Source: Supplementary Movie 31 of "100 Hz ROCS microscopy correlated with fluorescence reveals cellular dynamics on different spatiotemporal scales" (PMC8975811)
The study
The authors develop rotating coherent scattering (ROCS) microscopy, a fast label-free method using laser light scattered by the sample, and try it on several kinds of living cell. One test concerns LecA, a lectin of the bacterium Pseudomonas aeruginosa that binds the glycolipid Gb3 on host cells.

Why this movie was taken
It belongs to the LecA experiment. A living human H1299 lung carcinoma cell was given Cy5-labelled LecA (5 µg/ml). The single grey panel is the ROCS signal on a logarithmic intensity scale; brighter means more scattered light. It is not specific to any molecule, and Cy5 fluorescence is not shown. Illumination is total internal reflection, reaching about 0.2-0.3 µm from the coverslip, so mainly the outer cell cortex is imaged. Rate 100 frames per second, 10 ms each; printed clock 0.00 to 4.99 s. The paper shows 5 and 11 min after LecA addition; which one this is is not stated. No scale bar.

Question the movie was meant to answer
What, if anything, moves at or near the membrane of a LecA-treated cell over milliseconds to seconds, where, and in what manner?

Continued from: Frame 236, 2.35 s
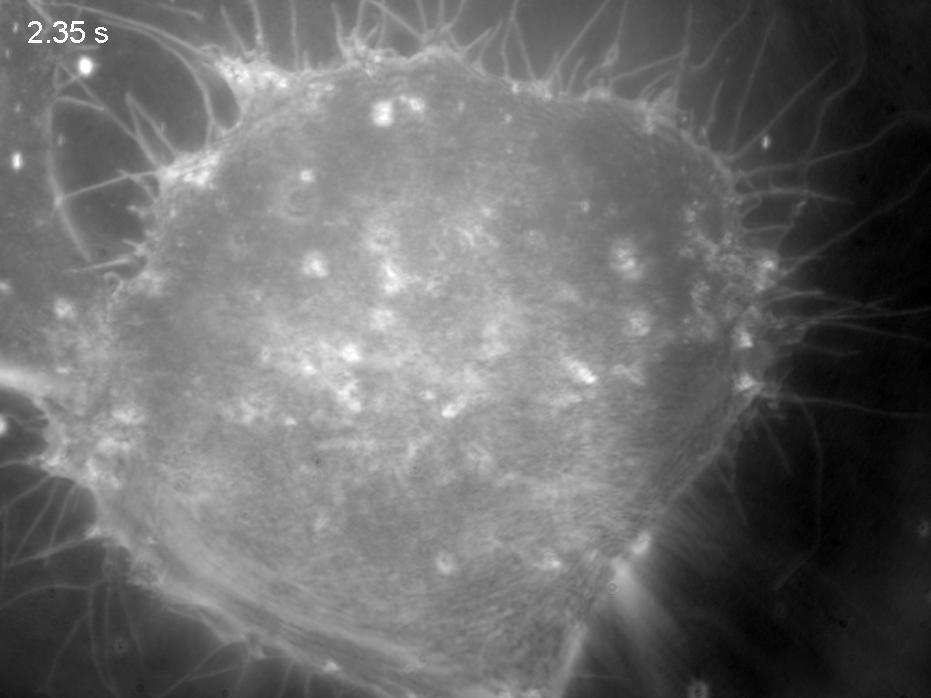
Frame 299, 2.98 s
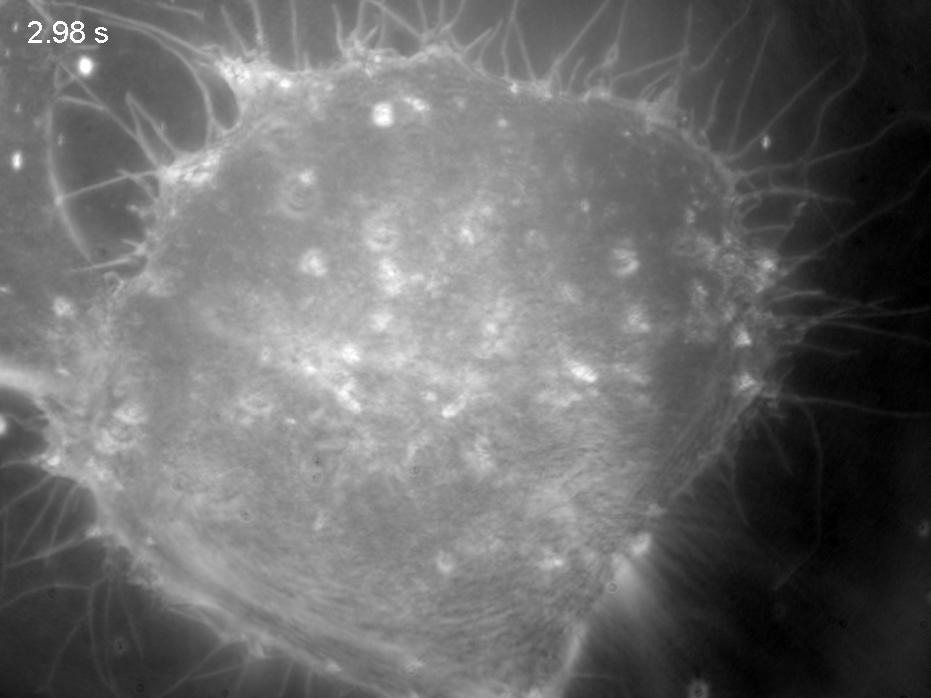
The cell now carries two small bodies along its upper side for 0.63 s while its framework holds. One comes into view beneath the upper right part of the cell at about 2.45 s and moves toward the upper margin, covering roughly 0.55 µm by 2.98 s. The other, whose run began near 1.7 s, reaches its farthest point at about 2.5 s and goes back along much of the same path, about 0.4 µm by 2.98 s. In other cells such reversals occur when a vesicle switches between opposing motors, which is a likely reading here.

The larger bodies change appearance at fixed sites. The oblique right-central body lengthens by about 2.46 s toward the cell interior, from about 1.5 to over 2 µm, then shortens by 2.98 s. Its end nearer the lower right margin barely moves, so a body anchored there and tilting in depth would fit, as would changing interference along a fixed row of scatterers. The reversal argues against tubule growth.

Beneath the upper left part of the cell, the ring-like patch gains concentric rings, while the nearby crescent is visible around 2.5–2.7 s but gone by 2.98 s. A ring is not evidence of a membrane pit, because small depth changes can produce such fringes. The fan dims and spreads around its fixed root, and the protrusions stay put. Nothing separates LecA's effect from ordinary transport and agitation.

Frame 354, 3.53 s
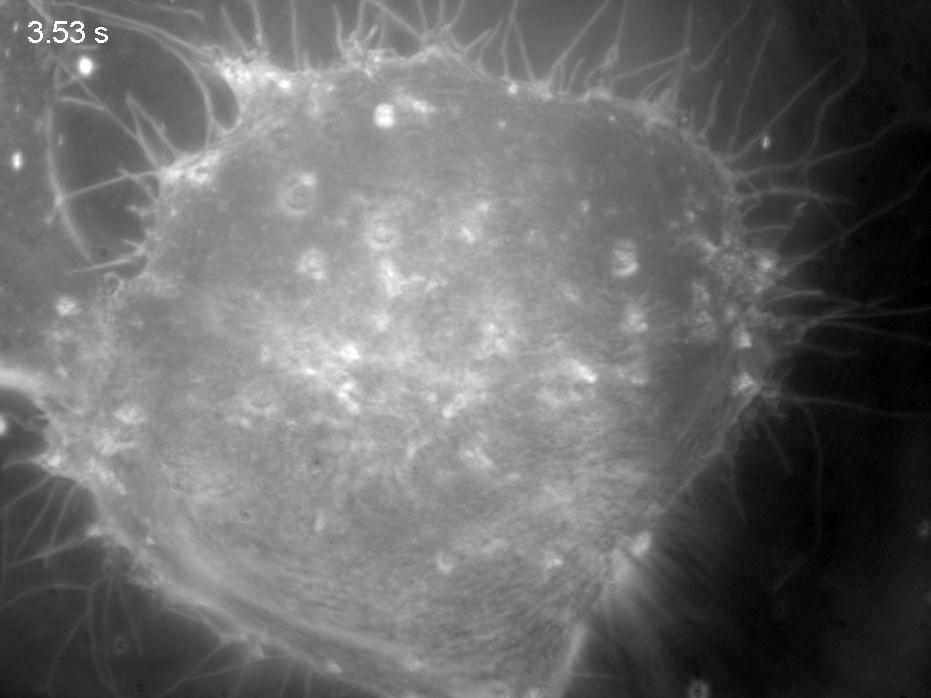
The cell transports one small body quickly along its upper right side while its margin and protrusions hold over 0.55 s. The body that appeared near 2.45 s covers about 0.8 µm more toward the upper margin, fastest before about 3.3 s, then nearly stops. A run of more than 1 µm with a pause fits a motor-carried vesicle near the membrane, though it may not be LecA cargo.

Bodies beneath the central region fluctuate at separate sites. The oblique right-central body stays compact until about 3.16 s, narrows by 3.26 s and remains thinner and dimmer at 3.53 s, still in place. Closer to the cell centre, a short side arm beside one compact body becomes clearer, while another body broadens into a patch. These could be mitochondria or clustered vesicles shifting slightly in depth, or neighbours coming in and out of interference. The arm does not lengthen steadily, so it is not good evidence for a tubule.

The upper-left ring-like patch becomes clearer, and the upper right cup becomes stacked stripes. Bodies fluctuating independently argue against one whole-cell displacement or focus drift as the main cause. At the lower right margin, the fan splits into sharper rays around its fixed root while nearby streaks keep reshuffling. None of this can be tied to LecA.

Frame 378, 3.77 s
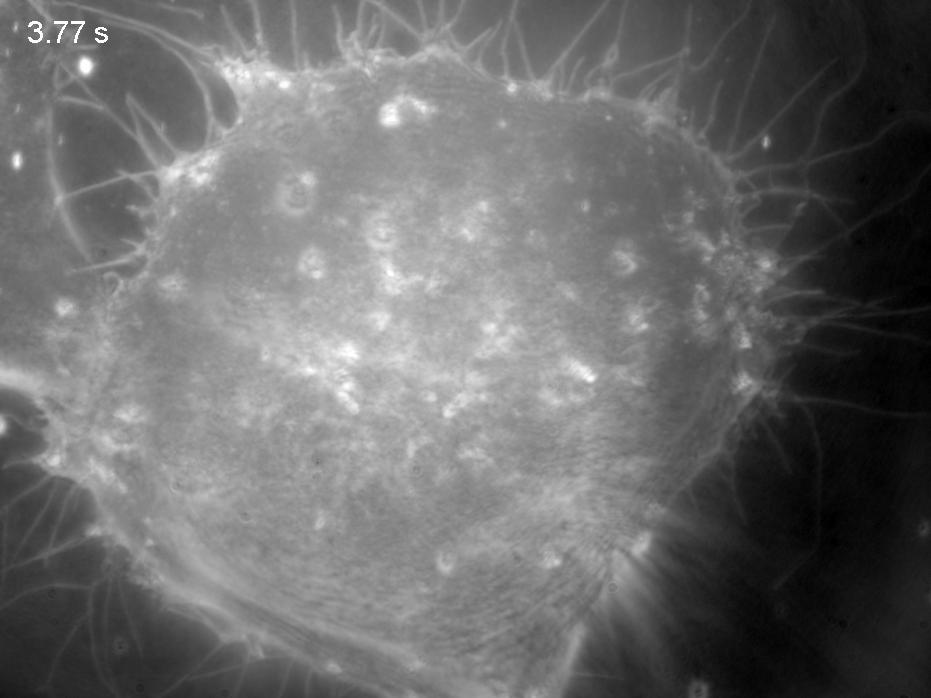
The cell starts to move its brightest near-surface body, close to the upper margin. Still for 3.5 s, the whole body now slides about 0.2 µm toward its neighbour, at roughly 0.8 µm/s, while a bright curved arm appears between them. Because the body itself shifts, this is more than brightness passing between fixed neighbours. The arm could be a vesicle coming into favourable depth or a membrane link, and neither fusion nor a growing tubule can be claimed. At the left margin, a patch against the cell edge moves inward by about 0.5 µm as its outline changes. That is the direction expected of cargo leaving the edge, but an organelle or fold could do the same.

The other margins, the protrusions and most bodies hold. At the lower right edge, from about 3.65 s, streaks inside the margin sharpen and increasingly point toward the fan's fixed root, and by 3.77 s rays radiate from it on both sides of the edge. Filaments could hardly assemble across a stationary margin this fast, so a strong scatterer there, perhaps thick cytoplasm or a membrane fold shifting slightly, probably interferes with light from its surroundings. This partly restores the shared source I had doubted. The upper-left crescent is absent, and nothing identifies a LecA effect.

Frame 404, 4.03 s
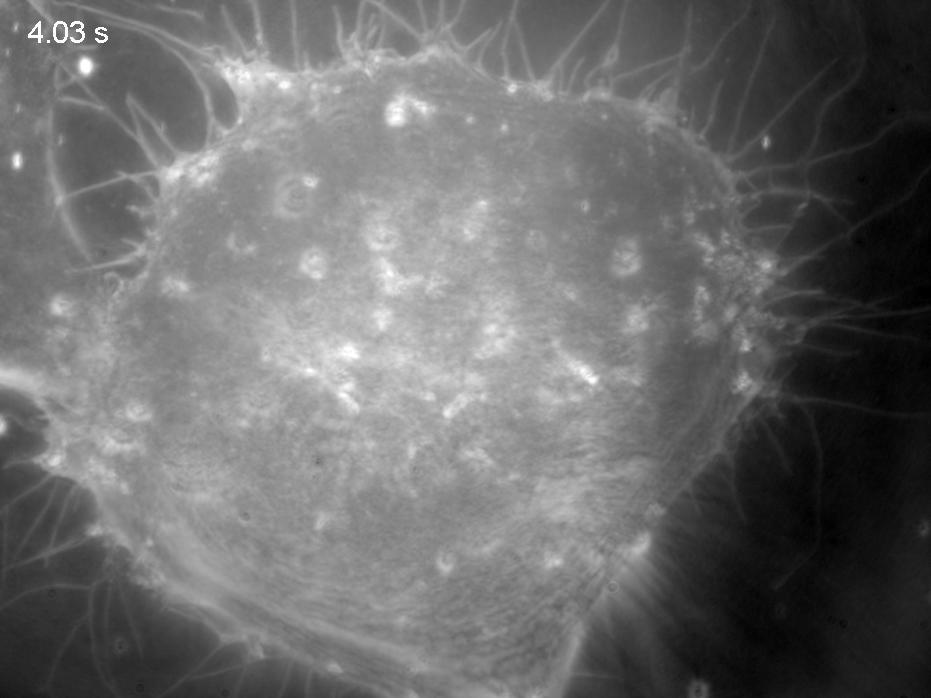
The cell keeps moving several small bodies over 0.26 s, while others fluctuate at fixed sites. The brightest body near the upper margin slides another 0.2 µm or more toward its neighbour. From about 3.84 s a small body comes into focus nearby and moves about 0.25 µm toward the one that had reversed its run earlier. Beneath the upper left part of the cell, the crescent, unseen for most of the previous second, is distinct again by 4.03 s at its old site, which supports confinement with excursions in depth.

The oblique right-central body draws out toward the cell interior from about 3.86 s and is a thin striated streak about 2.3 µm long by 4.03 s, while its bright end nearer the margin stays put. This repeats the lengthening seen near 2.46 s, so a rod-like organelle, perhaps a mitochondrion, pivoting in depth about a tethered end fits better than one-way tubule growth. Interference along a fixed row of scatterers remains possible. A second body closer to the cell centre also becomes a cleaner short rod, at a different angle, which argues against a single directional optical artefact.

At the lower right edge, the streaks inside the margin lose their radial alignment as the fan dims and spreads outside. Their fading together is consistent with a shared scattering source, but does not prove it. No LecA-specific uptake is resolved.

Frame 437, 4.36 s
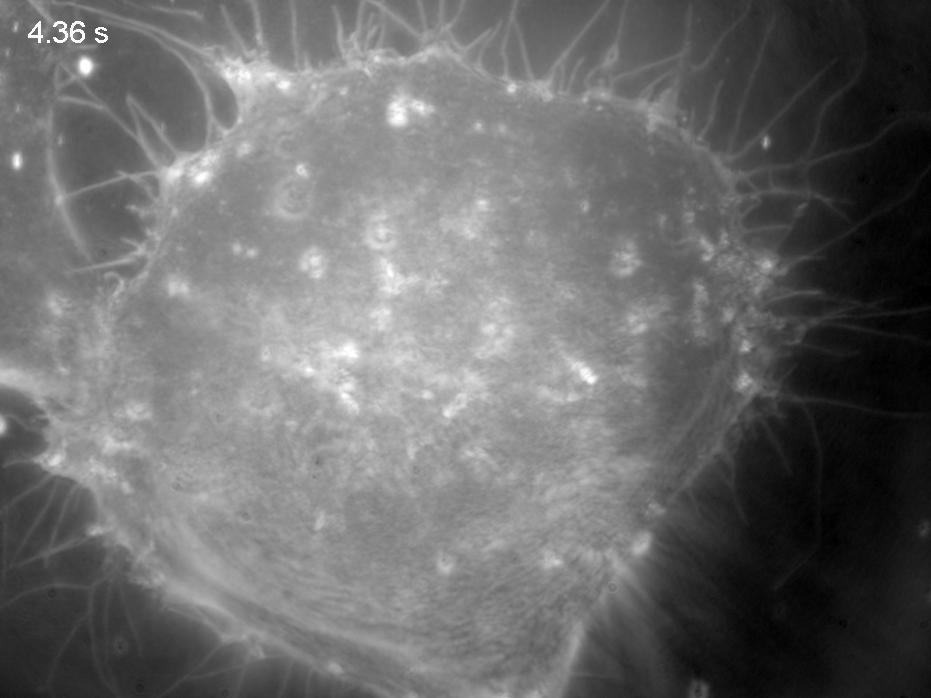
The cell shows its busiest transport so far over 0.33 s, with its protrusions in place. Beneath the upper left part of the cell, a bright spot beside the ring-like patch leaves it and travels about 0.6 µm toward the upper margin from about 4.1 s, reaching roughly 2 µm/s. Beneath the upper right part of the cell, the small body that had run earlier makes another step of about 0.4–0.5 µm toward the margin. Near the upper margin, another small body moves about 0.4 µm closer to a neighbour. Separate headings and timings rule out drift and fit vesicles carried along different tracks.

At the crescent's site, the arc gives way from about 4.1 s to small separate spots, clear by 4.25 s and still there at 4.36 s. My reading of it as one confined vesicle is therefore less secure: two closely spaced vesicles rising into focus would fit, as would one body producing split fringes. This cannot be read as vesicle fission.

The oblique right-central body shortens again, from about 2.3 to 1.6 µm, as its inward end dims. This reversal fits a small tilt in depth or changing interference better than tubule growth. At the lower right edge, the fan's rays sharpen and its root brightens from about 4.20 s, but streaks inside the margin form oblique bands rather than radial ones, so the two are only loosely coupled. No LecA-specific uptake is resolved.

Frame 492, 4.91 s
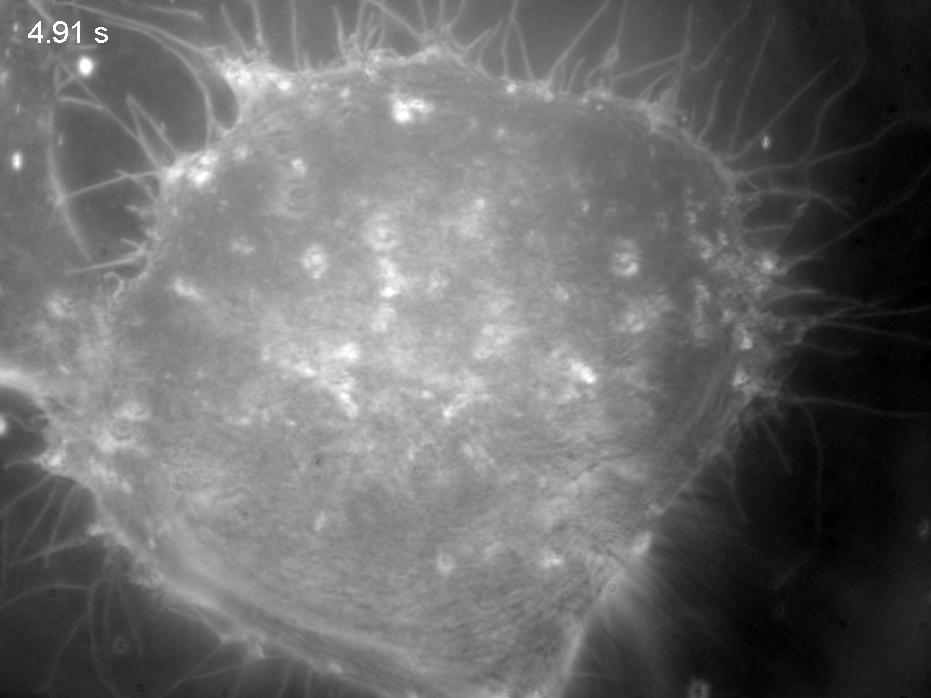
The cell ends nearly five seconds of recording with its outline and protrusions essentially where they began, but with several near-surface bodies displaced. The brightest body near the upper margin reaches about 0.7 µm from where it started, toward its neighbour. Close by, two small bodies come within about 0.8 µm of each other at about 4.5 s, then one turns back and retraces about 0.5 µm by 4.91 s, so they met without merging. The spot that left the ring-like patch slows and stops near 4.7 s. Beneath the left side, the patch that left the margin lies about 1 µm inward of its start and is drawn out, which could be cargo or an organelle moving inward but does not show uptake of LecA.

At the crescent's site, the separate spots blur into a faint patch by 4.91 s, so their separation was reversible, which further argues against vesicle fission. The oblique right-central body stays short, with its outer end in place.

Inside the lower right margin, broad oblique bands break into finer, sharper streaks from about 4.82 s, while the fan outside becomes smoother. These opposite changes again suggest loose coupling, probably through small movements of membrane, cortex or cytoplasm.

The movie therefore shows fast confined agitation together with short-range transport of a few bodies, within a stable cell. It does not exclude slower or unresolved LecA uptake, and without an untreated cell it cannot show whether LecA altered this motion.

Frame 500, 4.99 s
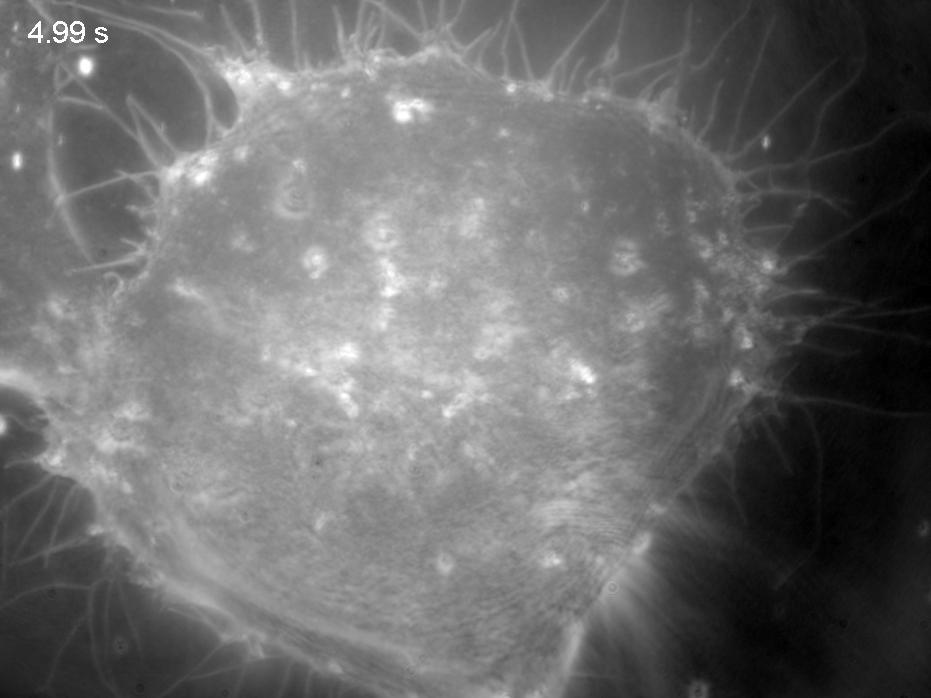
In its last 80 ms, the cell keeps its margin, protrusions and tethered bodies in place while scattering at the lower right edge becomes more ordered again. Just inside that margin, a diffuse patch sharpens from about 4.95 s into a stack of curved, nearly parallel bands, and the fan's rays strengthen outside around their fixed root. Cortical filaments could hardly assemble into such an array in tens of milliseconds, so these are probably interference fringes, shifted by a small movement of membrane, cortex or nearby cytoplasm. Because both sides now sharpen together, the opposite changes I noted at 4.91 s show only that their coupling varies.

Beneath the upper left part of the cell, the curved patch regains nested, ring-like arcs at its old site, as expected for a confined body shifting slightly in depth. The oblique right-central body stays compact and fixed. No tubule or uptake event is resolved.

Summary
An adherent cell keeps its shape through cortical actin and attachments, while vesicles, organelles and membrane near the coverslip are agitated by heat and active forces and some are carried by motors. LecA, a tetramer, can cluster Gb3 in the outer leaflet, and in other work this bends the membrane inward and LecA later reaches late endosomes and lysosomes (PMC8350385).

Over 0.00–4.99 s, this H1299 cell, about 25 µm wide by the scale of a companion recording of the same cell, kept its outline in place, with no blebbing or visible net growth of its protrusions. Beneath it, two kinds of motion coexist. Most bodies fluctuated within tens to hundreds of milliseconds around fixed sites. The upper-left crescent came and went repeatedly, and resolved into separate spots from about 4.1 s. The oblique right-central body lengthened near 2.46 and 4.03 s and shortened by 2.98 and 4.36 s. Inside the lower right margin, interference-like texture reshuffled continually. A minority of bodies travelled 0.5–2 µm at about 0.5–2 µm/s, with pauses and reversals. The clearest moved about 2 µm toward the upper margin between 2.45 and 4.4 s.

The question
The movie answers partly. What moves are bright bodies near the basal membrane. Confined, reversible fluctuation is clear at 1.06–1.07 and 1.32 s, where the upper-left crescent drops out within 10 ms and returns. Short directed transport is clear near the upper margin: one small body runs about 1 µm between 1.7 and 2.5 s and then turns back, and the brightest body slides about 0.7 µm from 3.5 s. At the right margin, a bright pair draws apart by about 0.6 µm from 0.9 to 1.8 s. No invagination or tubule is resolved. The authors describe this recording as showing LecA clusters in the membrane (focused structures) and in the actin cortex (defocused structures). The scattering alone cannot confirm that: it is not molecule-specific, no Cy5 is shown and there is no untreated cell. In the paper's overlays of other LecA-treated cells, some bright scattering bodies carry no Cy5. Whether LecA causes any of this motion is therefore not shown.

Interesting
First, several small bodies near the upper margin run, pause and reverse; two came within about 0.8 µm of each other at 4.5 s and one turned back without merging. They could be vesicles switching between motors. I am confident of the motion, not of the cargo. Endosome and lysosome labels with Cy5 imaged at a faster rate, with and without microtubule depolymerisation, would test this.

Second, a patch against the left margin moved about 1 µm inward after 3.5 s and became drawn out. It could be cargo leaving the edge, including internalised LecA, or an organelle or membrane fold shifting. Confidence in uptake is low. Simultaneous Cy5 and a membrane dye in TIRF would decide.

Third, the oblique right-central body repeatedly draws out while its outer end stays put. It could be a mitochondrion tethered at one end and tilting in depth. I am confident of the lengthening and shortening but not of its identity or of the tilting. Mitochondrial labelling alongside ROCS would test it.

